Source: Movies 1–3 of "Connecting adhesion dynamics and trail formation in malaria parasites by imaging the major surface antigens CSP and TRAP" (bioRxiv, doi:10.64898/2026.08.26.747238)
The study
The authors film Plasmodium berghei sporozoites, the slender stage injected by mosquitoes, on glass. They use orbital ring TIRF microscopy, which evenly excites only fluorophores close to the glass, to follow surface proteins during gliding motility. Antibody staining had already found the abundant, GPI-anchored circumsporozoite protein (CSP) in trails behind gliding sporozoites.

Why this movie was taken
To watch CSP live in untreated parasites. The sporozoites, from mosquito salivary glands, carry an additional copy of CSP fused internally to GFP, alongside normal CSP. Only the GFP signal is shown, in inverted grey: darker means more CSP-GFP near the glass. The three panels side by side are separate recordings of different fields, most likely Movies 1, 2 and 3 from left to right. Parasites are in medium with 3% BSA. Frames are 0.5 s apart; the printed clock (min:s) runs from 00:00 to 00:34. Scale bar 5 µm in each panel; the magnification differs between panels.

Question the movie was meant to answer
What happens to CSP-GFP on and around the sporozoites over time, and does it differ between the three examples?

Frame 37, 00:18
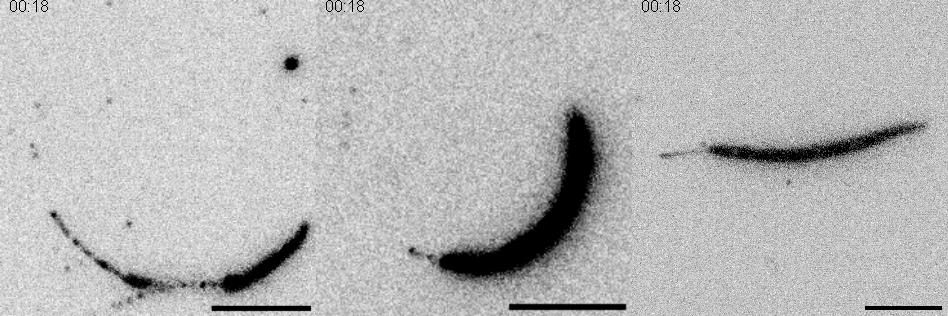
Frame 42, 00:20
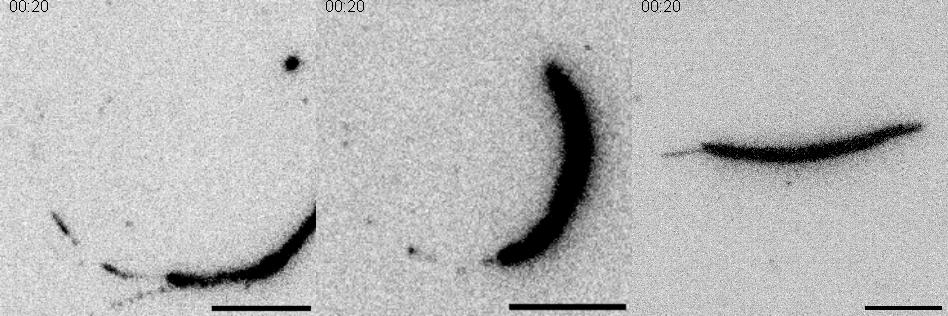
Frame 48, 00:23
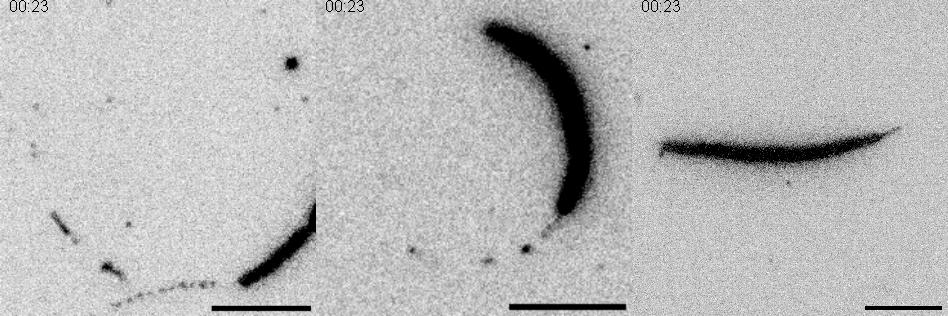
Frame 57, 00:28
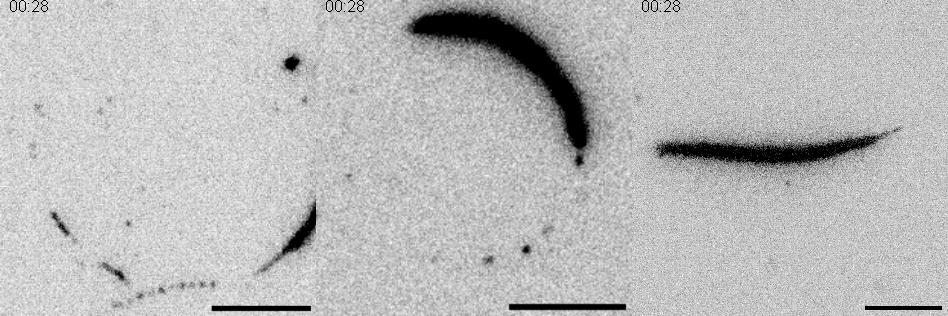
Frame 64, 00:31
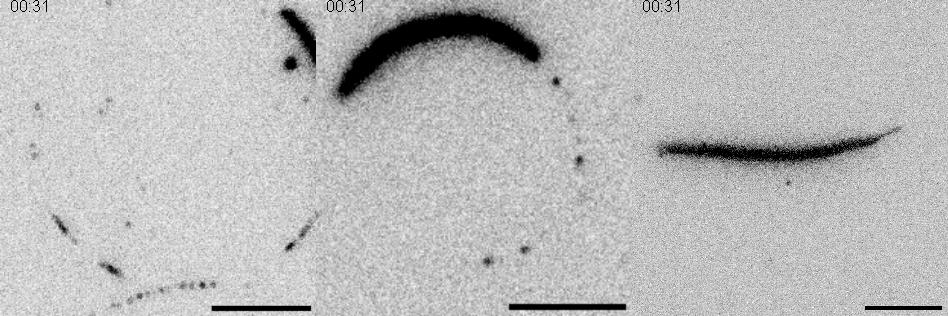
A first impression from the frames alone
A CSP deposit that seemed lost for seconds reappears at the same place for a moment. Seen: the deposit is a close doublet in frames 36-40, then a single varying spot to frame 50. It is absent in the sampled frames 52, 54, 56, 57 and 58, strong again at the same position in frame 60, and gone in frame 62. The notes describe only dips of about a frame. Established: ring TIRF shows only fluorophores very near the glass. Inference: the packet probably stayed anchored by a flexible link and swayed out of the illuminated layer for seconds. Visible trails would then underestimate what remains attached, not just what was shed. A drifting particle landing on the same point is possible but less likely.

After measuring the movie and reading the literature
A vanished malaria trail deposit briefly reappears in place
One speck of surface material left behind by a gliding malaria parasite went dark for three seconds and then showed again for one frame at the same spot and brightness, so in this single case going dark did not mean gone; whether it had lifted off the glass or its fluorescent tags had blinked was not tested.

As a sporozoite glides it pulls thin membrane strands from its rear; these snap and leave packets of CSP on the glass. In Movie 2 one packet, laid down at 00:17 as a doublet with a faint strand toward the departing parasite, stayed lit for about 8 s. It vanished for one frame (52), returned (53), vanished for six frames (54-59, about 3 s), returned for one frame (60) and was not seen again. The first reader missed the return at frame 53.

The event is real. The frame-60 spot is about 15 SD above empty background, has the brightness of frame 53 and lies about 6 nm from the earlier mean position, within a scatter of about 20 nm. During the gap roughly 90% or more of the signal is gone. Neighbours stay lit, so focus and illumination did not fail. Chance landing of a particle is expected about 0.0003 times.

It is also a single event. The same test finds it in Movie 2 (1 of 5 spot-runs) and in none of 199 runs in five other CSP-GFP recordings. Among fresh deposits of matched signal-to-noise in Movies 1 and 5, none of 19 runs shows even a two-frame gap.

The cause was not tested: there is no widefield view and no blinking control. I put about 52% on a packet that hangs on a broken strand, lifts out of the illuminated layer and touches down on the same point. A neighbour does move sideways by about 45 nm. But swaying, as first proposed, fits poorly: while lit, this packet is fixed and as steady as its brightest neighbour (CV 0.12 each). I put about 33% on a few GFP molecules going dark together and recovering, which the on-off levels fit. The absence elsewhere and the gradual fading of many Movie 5 deposits argue against it, yet photon numbers are unknown.

The wider inference, that visible trails underestimate what stays attached, is not supported. Five abrupt losses in Movie 5, the recording the authors use for 'sudden dissociation', never returned in 32-120 later visible frames, and the kymograph in Fig. 2E shows none visibly resuming.

The preprint shows this very deposit in Fig. 2B, but the panels stop before the loss; its text describes anchoring and one-way dissociation. A tethered vesicle leaving a TIRF layer is known elsewhere (PMC5360256). What is new is one return, of modest weight. Deciding test: alternate TIRF and widefield on fresh deposits, with immobilised single GFP under the same laser.

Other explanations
1. GFP blinking, if D held only one or a few emitters. About 33%, raised after a check. For: near two-state level, equal level on return, no sideways motion, lit-state noise no larger than that of F; single fluorescent proteins can go dark and recover over seconds (PS-CFP2, mEOS3.2 in PMC7536177; ordinary GFP from established knowledge). Against: 0 of 199 runs at similar signal-to-noise in five other CSP-GFP recordings did this; many Movie 5 deposits fade gradually, as many-emitter objects do; D was brighter and had lobes when laid down. Signal-to-noise is not photon number: gain, laser power and display scaling of Movie 2 are unknown, so this is not excluded.
2. Another piece of the same broken strand touched the spot after the packet had left. About 8%.
3. Focus, exposure, splice or display artefact. About 5%: neighbours steady, frames differ, bleaching does not reverse.
4. A free particle landing there at frame 60. About 2%. Ten transient detections at >=60% of D's brightness in 70 frames (one is D's own lobe); expected landings within 1.5 px of D in frames 54-70 are 2.5e-4, about 1e-3 for four deposits.

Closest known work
Nearest: the source preprint (opened): static anchored fragments and one-way sudden dissociation in the same line and microscope. Left as new: one fragment that went dark and came back in place. PMC5360256 (opened in part): vesicles pulled on tethers from <10 nm to >1 um leave the TIRF layer while neighbours stay unchanged; same optics, but AFM-forced, in PC12 membrane sheets, so the optical effect is known. PMC7536177 (opened in part): single fluorescent proteins go dark and return over seconds; if this is the cause, nothing biological is new. PMC12583564 (opened in part): CSP repeat mutants with TRAP trails by antibody; no live deposit dynamics in the passages read. Not opened, search openings only: PMC3406075 (TRAP shedding), PMC3696012 (SEP2 in trails), PMC7617726 and PMC10718147 (migrasomes). No sporozoite deposit that vanishes and returns was found by search.

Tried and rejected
Duplicate frames (none). Global focus or illumination dip (neighbours lit). Bleaching (reverses). Chance landing (2.5e-4). Residual glow in the gap: 1.8-2.0 SD, not claimed. Alternation with a faint spot at (434,261), 20, 22, 19 in frames 53, 54, 57: already present from frame 42, no clean alternation. Second example at site G, dark in frames 62-65 then 28 at 66: too weak. Three-frame gaps at dim spots in Movies 1 and 5: near noise, dropped. Withdrawn: field-wide extra flicker in Movie 2 as support for loose attachment; it came from dim spots and dark spells and mostly fades at matched brightness. The scan recovers the D event, so its nulls count.

